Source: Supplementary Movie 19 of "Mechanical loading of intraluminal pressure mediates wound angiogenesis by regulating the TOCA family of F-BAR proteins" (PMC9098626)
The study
The authors ask how pressure inside blood vessels affects the behaviour of endothelial cells during vessel growth, using injured zebrafish vessels and a microfluidic chip in which human umbilical vein endothelial cells (HUVECs) grow into a fibrin-collagen gel as vessel-like branches. Hydrostatic pressure can be applied to the inside of these branches.

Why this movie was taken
It belongs to a pair (Movies 18 and 19) following the Golgi apparatus and nucleus in on-chip branches, as a readout of cell front-rear polarity. Branches are mosaic: only some cells express EYFP-Golgi (green). Nuclei are stained with Hoechst 33342 (blue), overlaid on a grey transmitted-light (DIC) image. Single panel; frames 15 min apart, printed clock (h:min) 00:00 to 08:00; scale bar 25 µm. Imaging was done without or with intraluminal pressure; this one is probably the pressure-loaded condition, but the available text does not confirm it. The bright blue dots or line are not explained.

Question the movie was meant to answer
Where does the Golgi lie relative to the nucleus in cells of a branch, and does this change over time?

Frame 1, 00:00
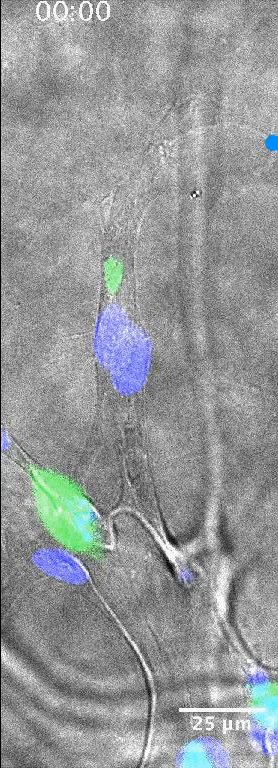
These HUVECs form a vessel-like branch that grows into fibrin-collagen gel, with leading cells pulling on the matrix and followers behind them. In migrating cells generally, the centrosome and Golgi often sit ahead of the nucleus, where an anterior Golgi is thought to support transport toward the front (PMC5898915), while Arp2/3-driven actin pushes the leading edge. TOCA-family F-BAR proteins couple membrane to that actin machinery through N-WASP (PMC4919469). Luminal pressure may disturb this polarity, although the loading condition here is unconfirmed.

This is the branch of Movie 18, picked up where that movie ends after about 11 h of tip extension. The leading part looks front-polarised: a compact EYFP-Golgi, roughly 10 µm long, lies just tipward of two overlapping nuclei, and thin processes extend beyond it. In Movie 18 this Golgi travelled just ahead of a follower's nucleus as it drew level with the leader's and edged past it, so it most likely belongs to the more tipward nucleus. The authors' mark lies at the far end of a fine process, where Movie 18's tip track stopped, so it probably marks the branch tip.

Near the base, another expressing cell has EYFP spread through a large spindle-shaped area overlapping Hoechst, so its polarity cannot be read. One frame does not show an open, pressurised lumen.

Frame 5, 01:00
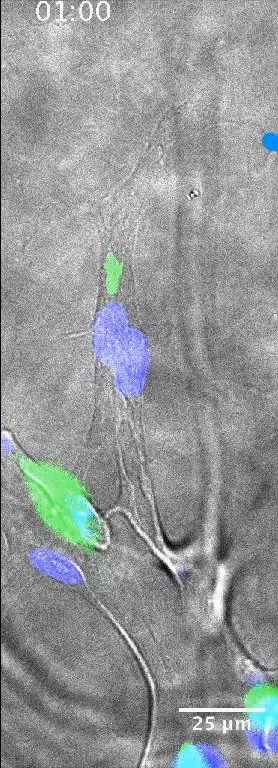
The leading cell keeps its forward polarity through this hour: its compact EYFP-Golgi remains just tipward of the nearer nucleus, with little change in spacing, and neither organelle advances appreciably. The authors' mark at the presumed branch tip also moves less than about 2 µm, so the extension recorded in Movie 18 has stalled. Microtubules and dynein probably hold the Golgi near the centrosome while actomyosin and nuclear linkages hold the nucleus behind it. Stable polarity without travel suggests that orientation is set separately from speed, although an hour is short.

The Hoechst mass now has a clearer waist, as expected of two overlapping nuclei that have slid or rotated slightly. Behind them, the stalk shows sharper longitudinal strands, perhaps cell edges drawn taut between the leading cells and the base, though a focus shift could contribute. A fine lateral process beside the nuclei is more distinct and may be probing or gripping matrix.

The bright EYFP cell at the base lengthens outward, its outer end shifting about 3-4 µm away from the branch while its inner end barely moves, so followers still rearrange. Its Hoechst overlap lies toward the branch-facing end, but the broad EYFP still prevents a polarity call.

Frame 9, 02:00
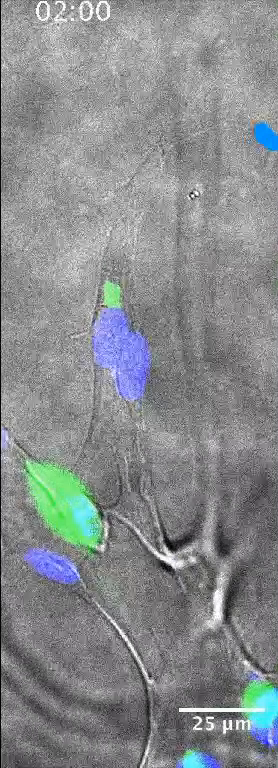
The leading cell keeps its Golgi tipward of the nucleus but draws it in. Over the hour the compact EYFP-Golgi shortens from about 12 to 8 µm, its front edge moving steadily back by about 8 µm after 01:15 until its rear edge touches the nearer nucleus. That nucleus shifts only 1-2 µm toward the base, so the spacing closes mainly because the Golgi retreats. Front-rear orientation is therefore intact, but less extended than an hour ago.

The branch tip probably withdraws too: the authors' marks step back about 4 µm, along the fine process that the tip followed outward. Golgi and tip thus begin to retreat together, while the nuclei nearly hold. Lost adhesion or membrane support at the front could let actomyosin pull the process in, with dynein gathering Golgi membranes toward a centrosome close to the nucleus; a tilt of the ribbon in depth could also shorten it.

At the base, a smoothly curved cell edge acquires a small corner by 01:15 that persists, with a straighter stretch beside it. This probably marks a local adhesion or a contractile pull. The broad-EYFP cell barely moves.

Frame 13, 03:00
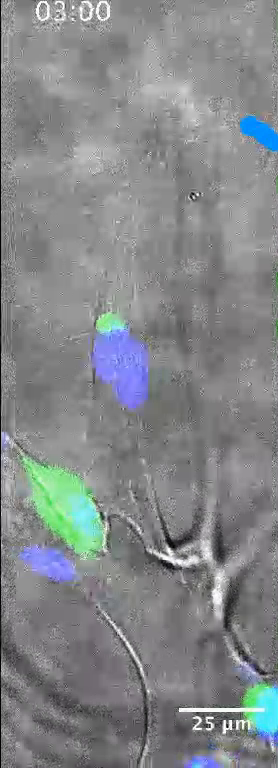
The leading cell is now withdrawing its nucleus as well as its Golgi, as part of a general retraction of the branch front. The EYFP-Golgi's front edge moves back about 9 µm in fairly even steps, while the front of the Hoechst mass follows by about 4 µm and its rear by only 2-3 µm. The authors' marks, which probably follow the branch tip, retreat another 5 µm. The front nucleus is therefore probably sliding slightly onto the one behind, which makes their waist shallower.

The Golgi flattens from a short block into a cap over the nuclear front, slightly overlapping it. It remains tipward, so polarity is kept even as the pair moves baseward. Actomyosin pulling through nuclear linkages, or lost forward adhesion, could drive this. The leading processes are too degraded by compression to show whether they have let go.

At the base, the edge between the broad-EYFP cell and the branch junction bows more, suggesting altered tension. The small corner on the other curved edge is smoothed by 03:00, perhaps a released adhesion.

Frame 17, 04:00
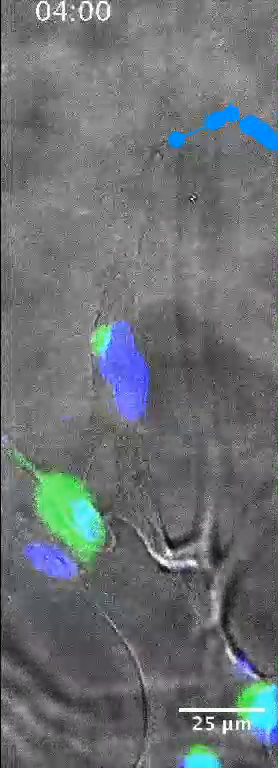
The branch front now gives way quickly while the leading cell's Golgi loses its place ahead of the nucleus. The authors' marks, probably on the branch tip, retreat about 20 µm this hour, nearly half of it in the last 15 minutes, which looks more like a long process losing its hold than slow shrinkage. The EYFP-Golgi turns steadily from a cap over the nuclear front to an upright patch on one flank, its rear edge moving 6-7 µm baseward. The nuclear front stays nearly still, so the Golgi is sliding past it, and the tipward bias is now weak: front-lateral rather than frontal. Dynein at the cell side may be pulling the centrosome and Golgi round, or the nucleus may be rotating beneath them.

The rear of the Hoechst mass shifts about 4 µm baseward, so the nuclei spread along the branch rather than retreat as a unit. Fine strands still run tipward from the Golgi side, so withdrawal is incomplete.

At the base, the broad-EYFP cell looks rounder with a thin tail by 04:00, perhaps contracting, though that sudden change may partly be compression. Another EYFP-positive follower edges into view, its signal overlapping Hoechst, and a tapered follower nucleus enters the narrow strand.

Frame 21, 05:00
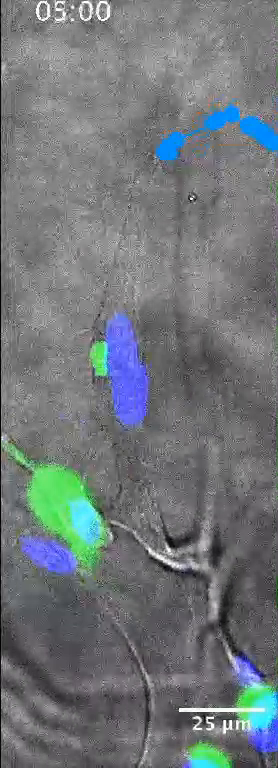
The leading cell's Golgi has now lost its frontal position: it slides a further 5-6 µm baseward along the flank of the front nucleus, faster in the second half-hour, while the front of the Hoechst mass creeps 2-3 µm tipward. The nucleus is probably moving past a Golgi that dynein and microtubules are repositioning, although nuclear rotation could contribute. The two nuclear outlines can be followed without crossing, so the Golgi most likely still belongs to the front nucleus, as in Movie 18, and is lateral to slightly rearward of its centre.

The retreat of the presumed branch tip ends: the authors' marks step back another 7 µm, mostly by 04:15, and then settle some 33 µm from their start. A long, thin process still runs tipward from the Golgi side, but it may be a remnant rather than active protrusion. The Hoechst mass lengthens to about 33 µm, mainly as the rear nucleus moves baseward.

At the base, the broad-EYFP cell keeps its outer tail, supporting a real process, and extends its opposite end a few micrometres past the neighbouring unlabelled cell's nucleus, probably a new protrusion.

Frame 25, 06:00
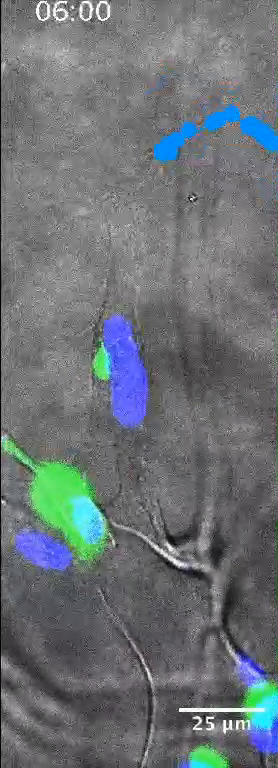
The branch tip probably stops withdrawing and starts out again while the leading cell's Golgi rests at the flank of its nucleus. The authors' marks stay at their innermost place until about 05:45, then jump some 11 µm outward by 06:00, back along the track of retreat. The EYFP-Golgi slips only 1-2 µm baseward, mostly by 05:30, against 5-6 µm the hour before, while the Hoechst mass keeps its length and position. If the marks follow the tip, extension can resume before the Golgi regains the front; centrosome loss also leaves endothelial polarity and movement in 3D intact (PMC5898915).

The Golgi narrows from a block to a teardrop and overlaps the nuclear edge slightly more, so dynein and microtubules are probably holding it close to the nucleus. Fine edges still converge tipward beyond the nucleus, so the cell keeps a tapered front without a frontal Golgi.

At the base, the broad-EYFP cell pulls in and rounds the end it had extended, so that protrusion was probably transient; its outer tail persists. The neighbouring unlabelled cell's nucleus drifts about 2 µm outward, perhaps as the two cells adjust their contact.

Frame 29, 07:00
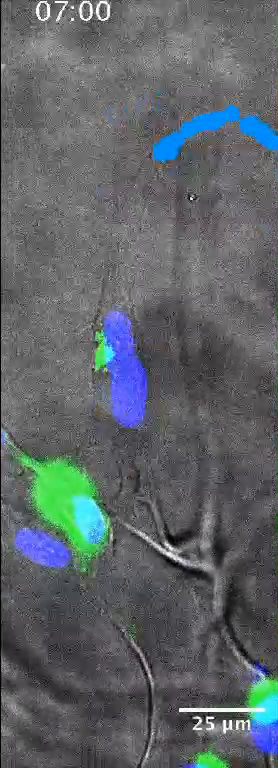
The leading cell partly restores its forward polarity as the branch front recovers. The EYFP-Golgi drifts nearly 4 µm tipward along the flank of the front nucleus through the hour, while the front of the Hoechst mass advances at most about 1 µm and its rear stays put. The authors' marks, probably on the tip, continue outward to about 17 µm from their innermost place by 06:30; later ones overlap older marks and cannot be read well. The tip's return thus slightly precedes the Golgi's, as if renewed forward pull or microtubule growth drew the centrosome and Golgi after it, though dynein-based repositioning could run independently. The Golgi is now front-lateral to the nuclear mass and overlaps the nucleus more, with a ragged outline. The sharper waist supports two nuclei.

At the base, a tapered follower nucleus withdraws about 6 µm along the narrow strand, while the neighbouring EYFP signal shifts only about 1 µm; actomyosin may be pulling the nucleus back. The broad-EYFP cell extends its inner end about 3 µm as a narrow point, and faint EYFP appears beside the curved edge from about 06:30, possibly a thin process.

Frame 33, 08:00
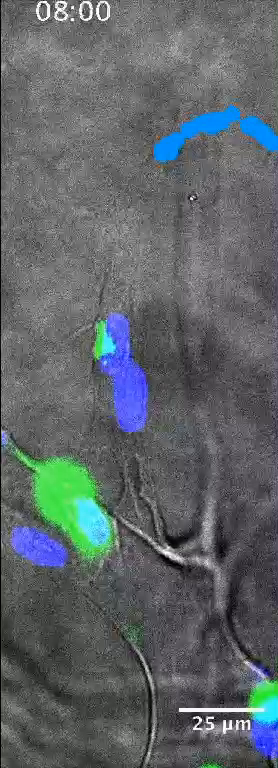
The leading cell carries its EYFP-Golgi another 3 µm or so tipward at a steady pace, still beside the front nucleus. The front of the Hoechst mass stays put and its rear slips only about 1 µm baseward, so microtubules and dynein are probably again moving the Golgi past the nucleus. The Golgi smooths into a compact strip, still 1-2 µm short of the nuclear tip: front-lateral, not frontal. A sharper step between the nuclei places it clearly alongside the front one, in keeping with the pairing seen in Movie 18. Fine processes still run tipward and sideways, and the authors' marks reach no further than the earlier track, so the presumed tip has not regained its starting place.

At the base, the broad-EYFP cell withdraws its narrow inner end by about 07:15 and rounds it, another transient protrusion, while its outer tail persists. The follower at the lower edge recedes almost out of view.

Over eight hours, the Golgi went from ahead to beside the nucleus and only partly back, while the tip probably withdrew and partly re-extended. Movie 18 shows the same branch extending beforehand, so the reversal fits pressure loading between the two, but time and imaging differ as well.

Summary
Endothelial branches extend when leading cells couple forward protrusion to traction on the matrix, and the Golgi and centrosome commonly sit ahead of the nucleus. This movie continues Movie 18, in which the same branch extended and a follower's nucleus, Golgi ahead, drew level with and edged past the leader's. Here the front began with that compact EYFP-Golgi tipward of two overlapping nuclei, and held it through 01:00. From about 01:15 the Golgi drew back. It touched the nearer nucleus by 02:00, capped it by 03:00, was turning onto its flank by 04:00 and settled there by 05:30, some 26 µm from its start. The authors' marks, probably following the branch tip, withdrew about 33 µm by 05:00, mostly between 03:00 and 04:15, then returned about 17 µm outward by 06:30. From 06:00 to 08:00 the Golgi recovered about 6-7 µm, ending front-lateral. The Hoechst mass lengthened from about 26 to 34 µm, mainly because the rear nucleus moved 9-10 µm baseward. Near the base, the broad-EYFP cell rounded, kept an outer tail and made transient protrusions. Microtubule-dynein repositioning probably moved the Golgi, but no frame shows the mechanism.

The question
For the one readable Golgi, the position clearly changes relative to the nearest nucleus: ahead at 00:00 and 02:00, front-lateral at 04:00, lateral at 06:00 and front-lateral again at 08:00. In Movie 18 it moved with the nucleus that became the more tipward one, and both nuclear outlines can be followed here without crossing, so it most likely belongs to the front nucleus and forward polarity was lost and only partly regained. Other EYFP-positive cells have signal too broad, or too close to the field edge, to score. Extension in Movie 18 followed by withdrawal here fits pressure loading that halts the branch and disturbs polarity. It is one branch, with no unloaded control over the same hours and no confirmed loading condition, so it cannot prove a pressure effect.

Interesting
First, the Golgi left the front before the fastest tip withdrawal, and the tip probably began to re-extend before the Golgi moved forward again. Losing a forward Golgi may help the tip withdraw, but regaining one does not seem required for a restart; centrosome loss likewise leaves endothelial polarity and movement in 3D intact (PMC5898915). The Golgi movement is certain; the tip timing depends on what the marks mean. Label centrosome, membrane and F-actin, and inhibit dynein while varying pressure.

Second, the rear nucleus, the former leader's, slides baseward while the Golgi-bearing one nearly holds, undoing the crowding seen in Movie 18. Overtaking and U-turns are common in angiogenic branches (PMC6594931). The spreading is fairly certain, its cause not. Mosaic nuclear and junctional VE-cadherin labels would test whether the cells slide past each other.

Third, the broad-EYFP cell rounds and extends and retracts its inner end while its neighbour's nucleus drifts about 8 µm outward by 08:00. These cells may be renegotiating contact or being held outside the branch. Confidence is low, since high reporter expression could also alter behaviour. Compare low expressors using a second Golgi marker and junction imaging.

